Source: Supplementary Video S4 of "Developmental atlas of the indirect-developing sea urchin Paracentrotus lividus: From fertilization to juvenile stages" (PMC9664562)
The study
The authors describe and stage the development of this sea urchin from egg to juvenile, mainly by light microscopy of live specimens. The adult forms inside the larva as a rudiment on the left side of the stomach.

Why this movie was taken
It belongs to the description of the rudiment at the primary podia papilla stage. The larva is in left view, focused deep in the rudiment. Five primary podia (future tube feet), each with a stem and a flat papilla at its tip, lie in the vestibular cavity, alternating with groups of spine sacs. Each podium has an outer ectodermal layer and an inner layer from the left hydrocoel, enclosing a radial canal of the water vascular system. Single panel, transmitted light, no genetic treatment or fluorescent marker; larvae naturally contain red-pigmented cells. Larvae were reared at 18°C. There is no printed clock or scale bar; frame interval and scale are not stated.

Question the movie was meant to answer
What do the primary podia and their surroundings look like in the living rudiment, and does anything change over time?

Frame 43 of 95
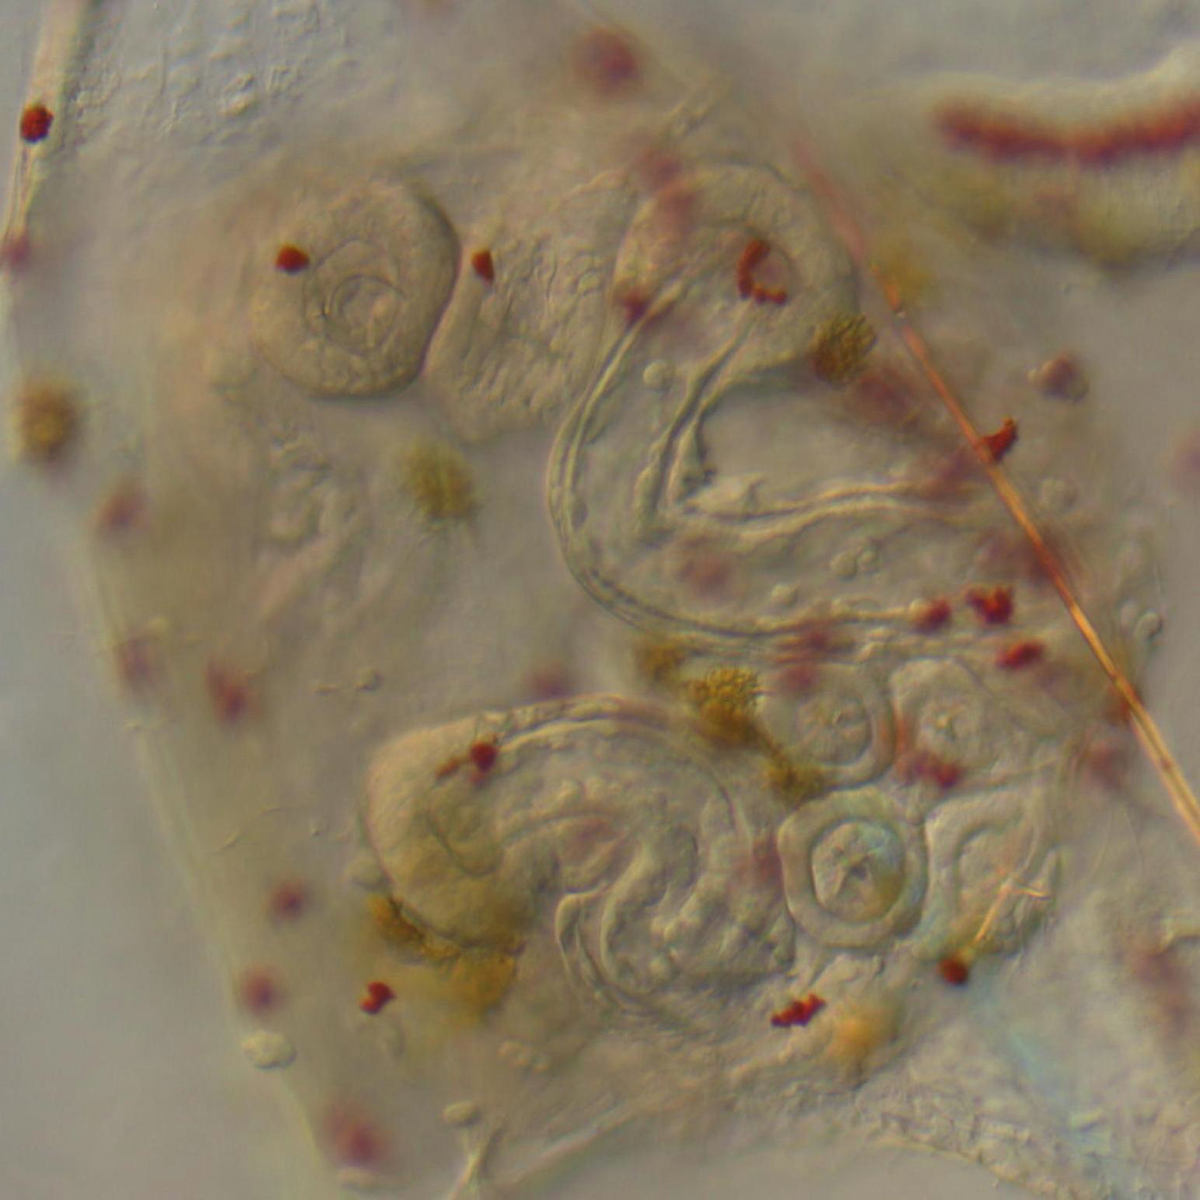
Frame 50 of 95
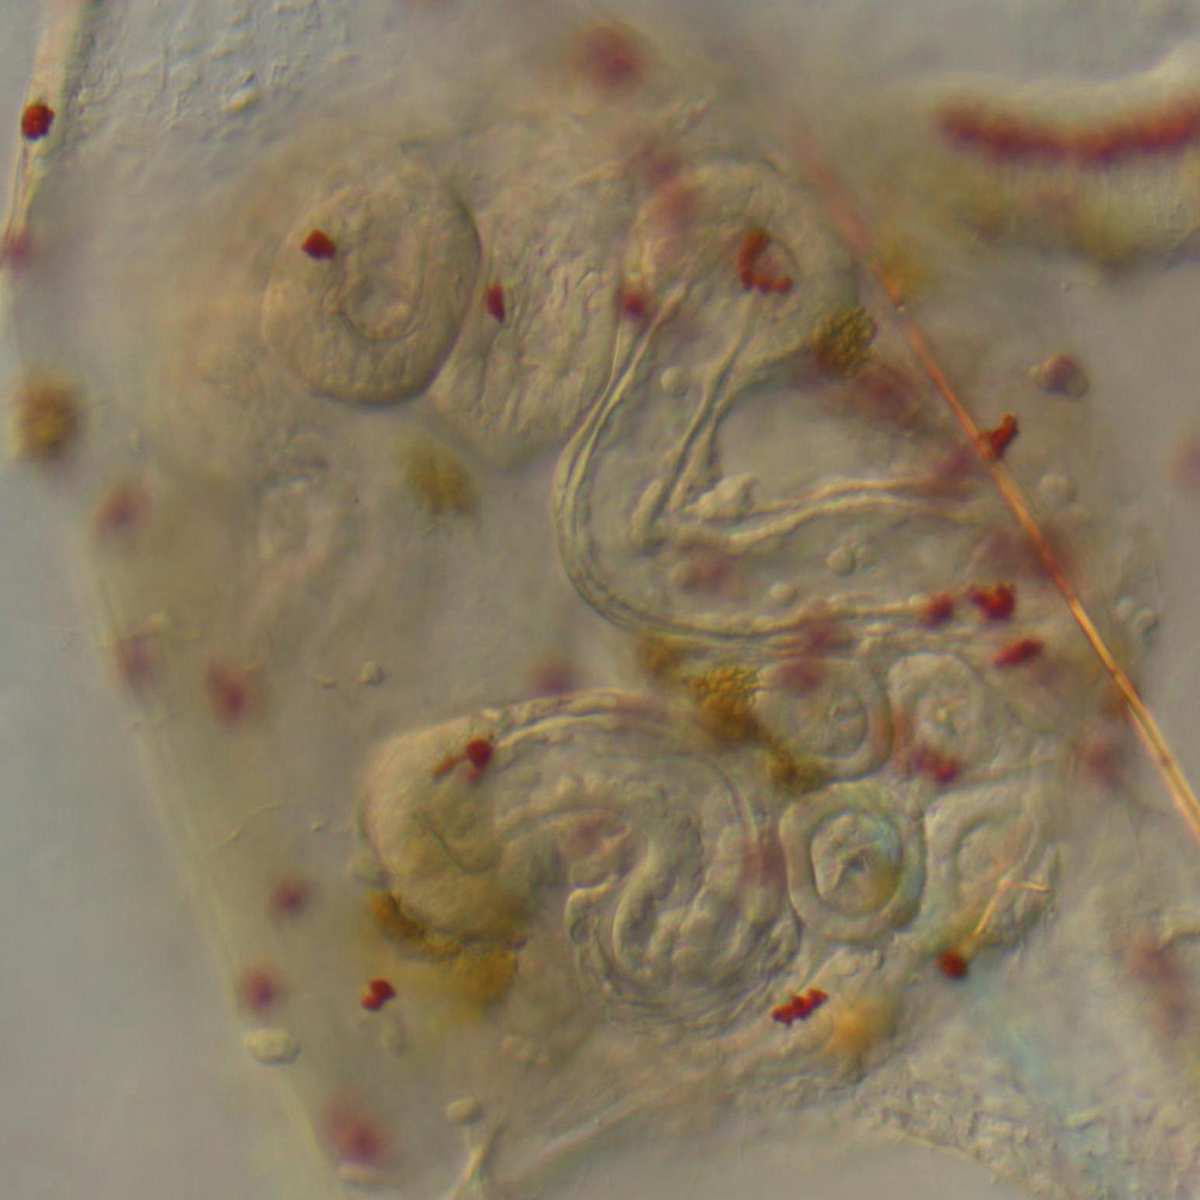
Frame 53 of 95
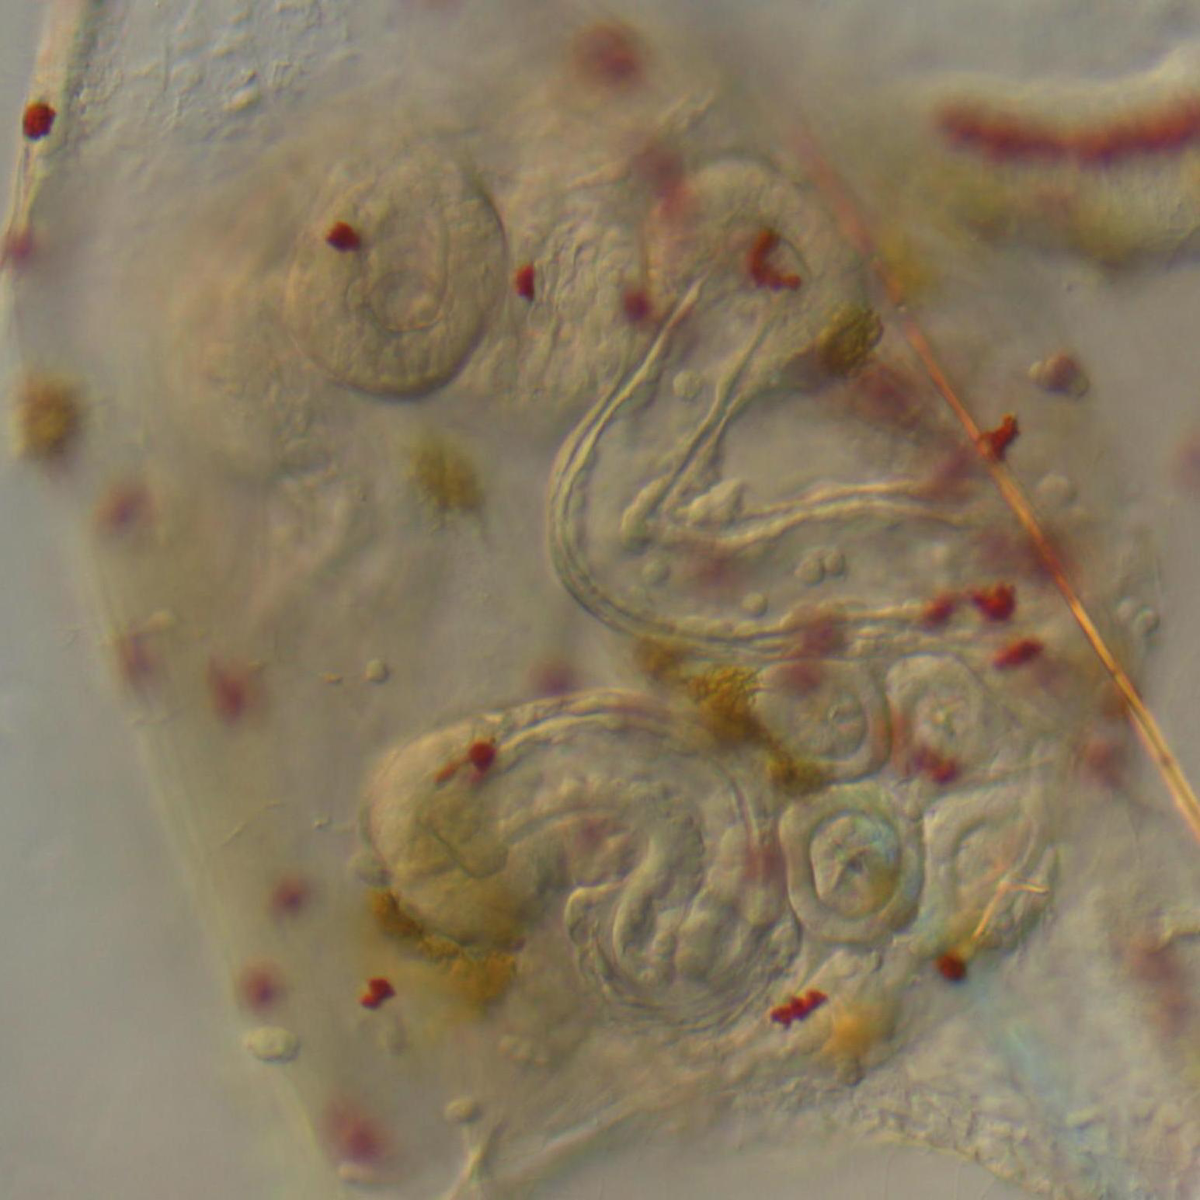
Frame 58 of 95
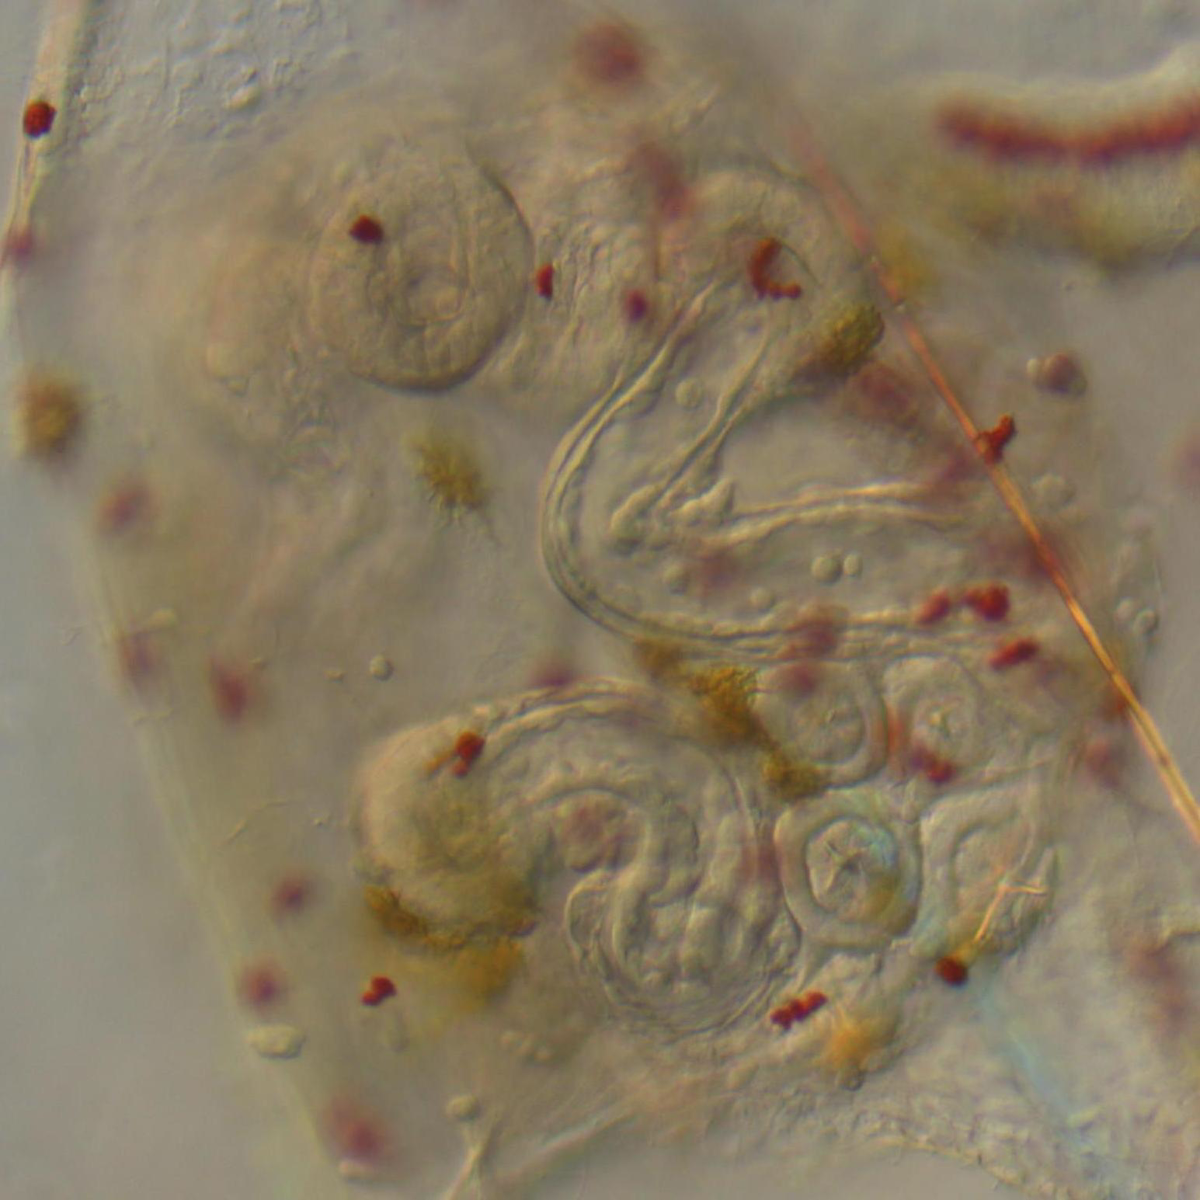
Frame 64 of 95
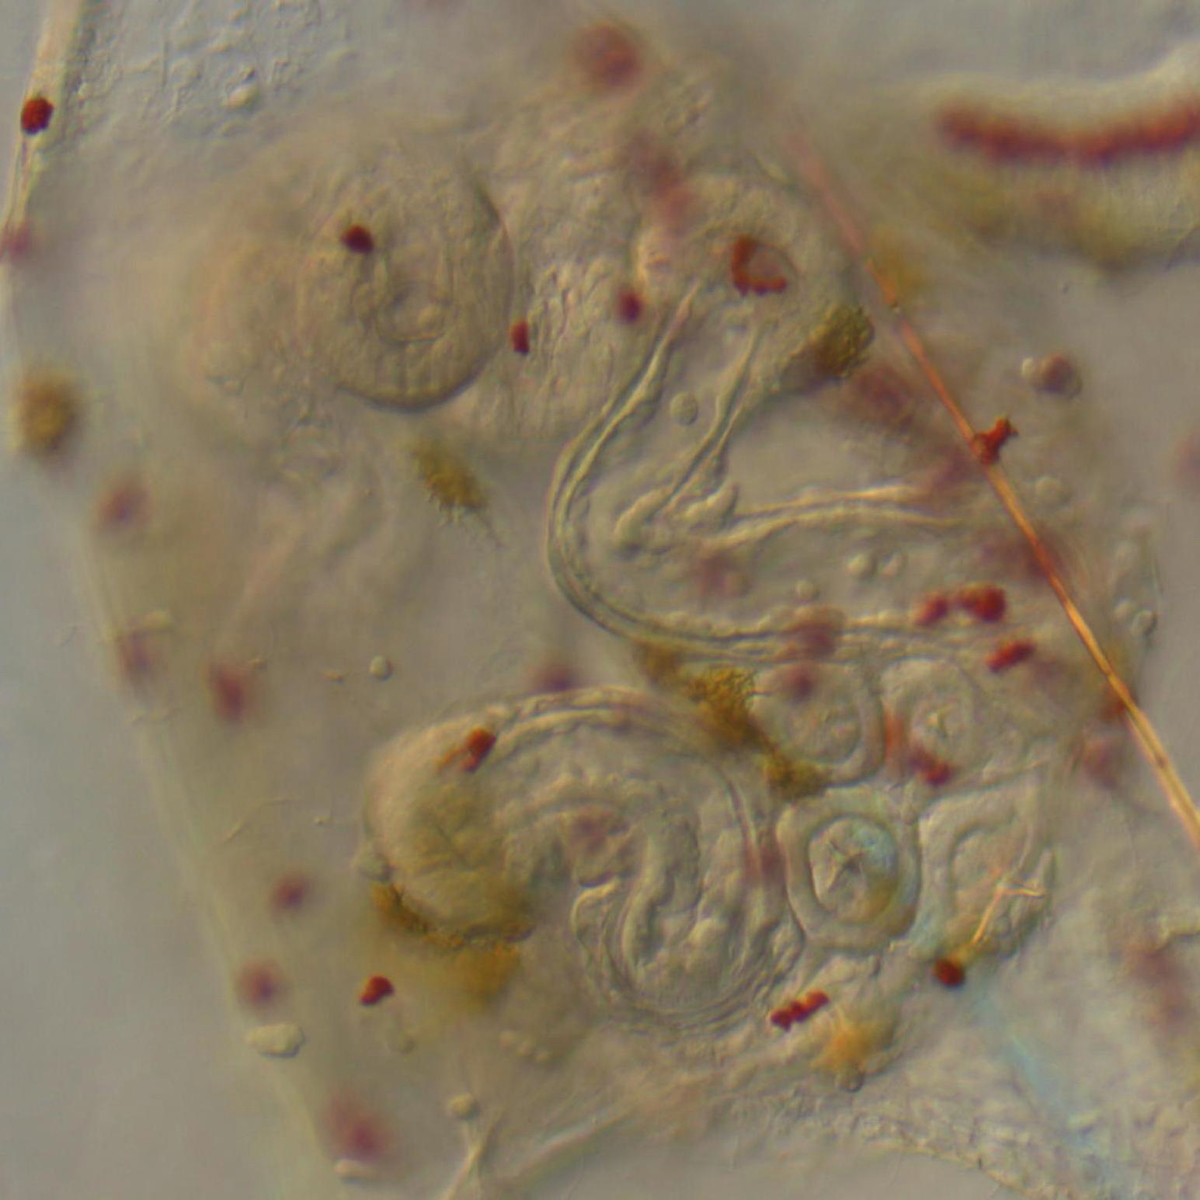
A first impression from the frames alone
The tight bend may work as a pinch valve that isolates the distal canal. Seen: as the stem loops out, the inner wall forms a sharp tongue and the lumen in this focal plane becomes narrower at the bend than in the proximal stem. In this period the proximal round bodies move first toward the bend and then back past nearly still walls, while the single body beyond the bend mostly moves with its walls, apart from a small early baseward slip in frames 58-64. Earlier (frames 21-39), with the bend more open, that body travelled around it in both directions. Inference: kinking could trap fluid and hold distal shape while proximal fluid moves, which would also explain why flow and stem length are not locked together. A lumen that stays open outside the focal plane is a real alternative.

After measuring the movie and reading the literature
Bent tube-foot canal narrows but visibly stays open
When one young tube foot folds inside a sea urchin larva, its canal narrows at the bend and a cell beyond the bend barely moves, but a gap about as wide as that cell stays visible and the part beyond the bend lengthens and shortens in step with the fluid below it, so a closed valve is unlikely though not ruled out.

The future tube feet of this larva are already hydraulic: the paper says water pumped by the left axocoel carries coelomocytes back and forth and moves the podia. The first reader saw one podium fold so sharply that its inner wall makes a tongue, and suggested a pinch valve.

What cannot be tested comes first. The movie is one optical plane of one podium through one kink. Lumen depth, distal volume and pressure are unknown, and 0 of 4 bodies cross the bend at maximum kink.

The description holds. The gap from tongue to outer wall line falls from 65 to 54 px between frames 43 and 67, against 90-95 in the proximal stem. Two of two tracked proximal bodies move 35-38 px toward the bend in frames 48-54 and about 70 back by 66. The one distal body moves 1-2 px relative to its walls, then 7-16 px baseward.

A valve does not follow. A clear lumen of about 30 px, near one body diameter, stays visible. The in-plane area between throat and distal body follows the proximal bodies in 3 of 3 strokes: +1739, -1581 and -993 px2. The correlation is 0.98 against at most 0.51 for shifted series, and independent ways of cutting the area give 0.90-0.95. Near the narrowest gap, frames 70-74, the distal body slips about 20 px baseward.

Some measurements go against a simple open tube. The area change is mainly length; width changes by only 2-3 px and one of three local widths does not follow. The podium swings in phase with flow, so shared motion may supply part of the correlation, although 0.90 remains after removing swing. The top of the segment changes oppositely, and with material cuts the proximal part hardly changes in frames 48-55. The fluid budget does not close. A sealed segment that lengthens and thins in depth is therefore not excluded.

My reading (inference, about 65%) is an open, narrowed, blind-ended flexible tube, in which a body near the tip need not move relative to its walls. A complete seal is about 8%, a leaky throttle about 15%. In Video 3 one podial body is still while ring-canal cells move, with no visible kink, but it may be attached.

Figures 12 and 13 and the supplement show bent podia without flow data. The nearest outside paper suggests valve-like kinks in other tubes. I confirm the observation, do not support the interpretation, and rate interest low.

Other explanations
1. Pinch valve sealing the distal canal, about 8%. For: distal body moves 1-2 px with proximal bodies moving 35-38 px; 0 of 4 bodies cross. Against: visible gap of about 30 px, in-phase distal area in 3 of 3 strokes, slip of the distal body near the narrowest gap. A sealed segment that changes shape at constant volume (longer, thinner in depth) would also give area changes; only depth imaging excludes it.
2. Leaky throttle that slows flow or stops cells, about 15%. For: throat about 0.6 of the proximal width between wall lines, about one cell wide inside the lining. Against: gap size does not follow proximal flow (r = -0.12); pressure not measured. It overlaps with the best explanation.
3. Distal body held by or rubbing on the lining, about 5% as the main cause. For: it moves with its walls. Against: it went round the bend in frames 20-38 and slipped after 55.
4. Podium swing, rotation or focus producing the area signal, so that nothing can be said about sealing, about 7% as the whole account. For: swing in phase with flow, width changes small. Against: four ways of cutting the area agree.
5. Ciliary counter-flow: not testable with four bodies.

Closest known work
Nearest: PMC9664562 (source, opened): same movie; reports back-and-forth coelomocytes and podia moved by injected water; no bend or lumen measurement. PMC5753120 (Hiermeier and Männer, passages opened): a bench Liebau pump works better when kinked, and kinks are suggested to act like valves, including the Ciona heart apex; same idea, different system, whereas this kink looks open. PMC11177778 (passages opened): adult sea star tube feet extend by fluid exchange with an ampulla; same hydraulic principle, adult feet, no kink. PMC12769602 (passages opened): holothuroid water-vascular anatomy, no flow. Six searches found no bend valve in echinoid primary podia; older anatomy outside open PMC was not reached. What is left as new is only the measurement, in one podium, of an in-plane narrowing with in-phase distal length change.

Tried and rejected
Distal-body template tracking backward past frame 36 drifted onto wall texture (0.5); P1/P2 tracks before about frame 40 and late ones (scores 0.56 at frame 72 for P1, 0.48 at 77 for P2) are weak, so the proximal half of the frame 70-74 stroke is less certain. The third body's track stuck on fixed texture after frame 58 and was replaced by reading frames. Fixed-line kymographs were confounded by podium rotation. Body displacement times stem width overpredicts area change (3679 against 2737 px2 summed in frames 48-55; 7363 against 2404 in 55-67), so no closed fluid budget is claimed. My first wording, that the distal part widens, was rejected: a check shows mainly length change. Video 3: a body in one podial canal moved at most 4 px, about as much as nearby wall (3 px), while a ring-canal cluster moved up to 38 px (score as low as 0.46), with no kink visible in plane; that body may be attached.

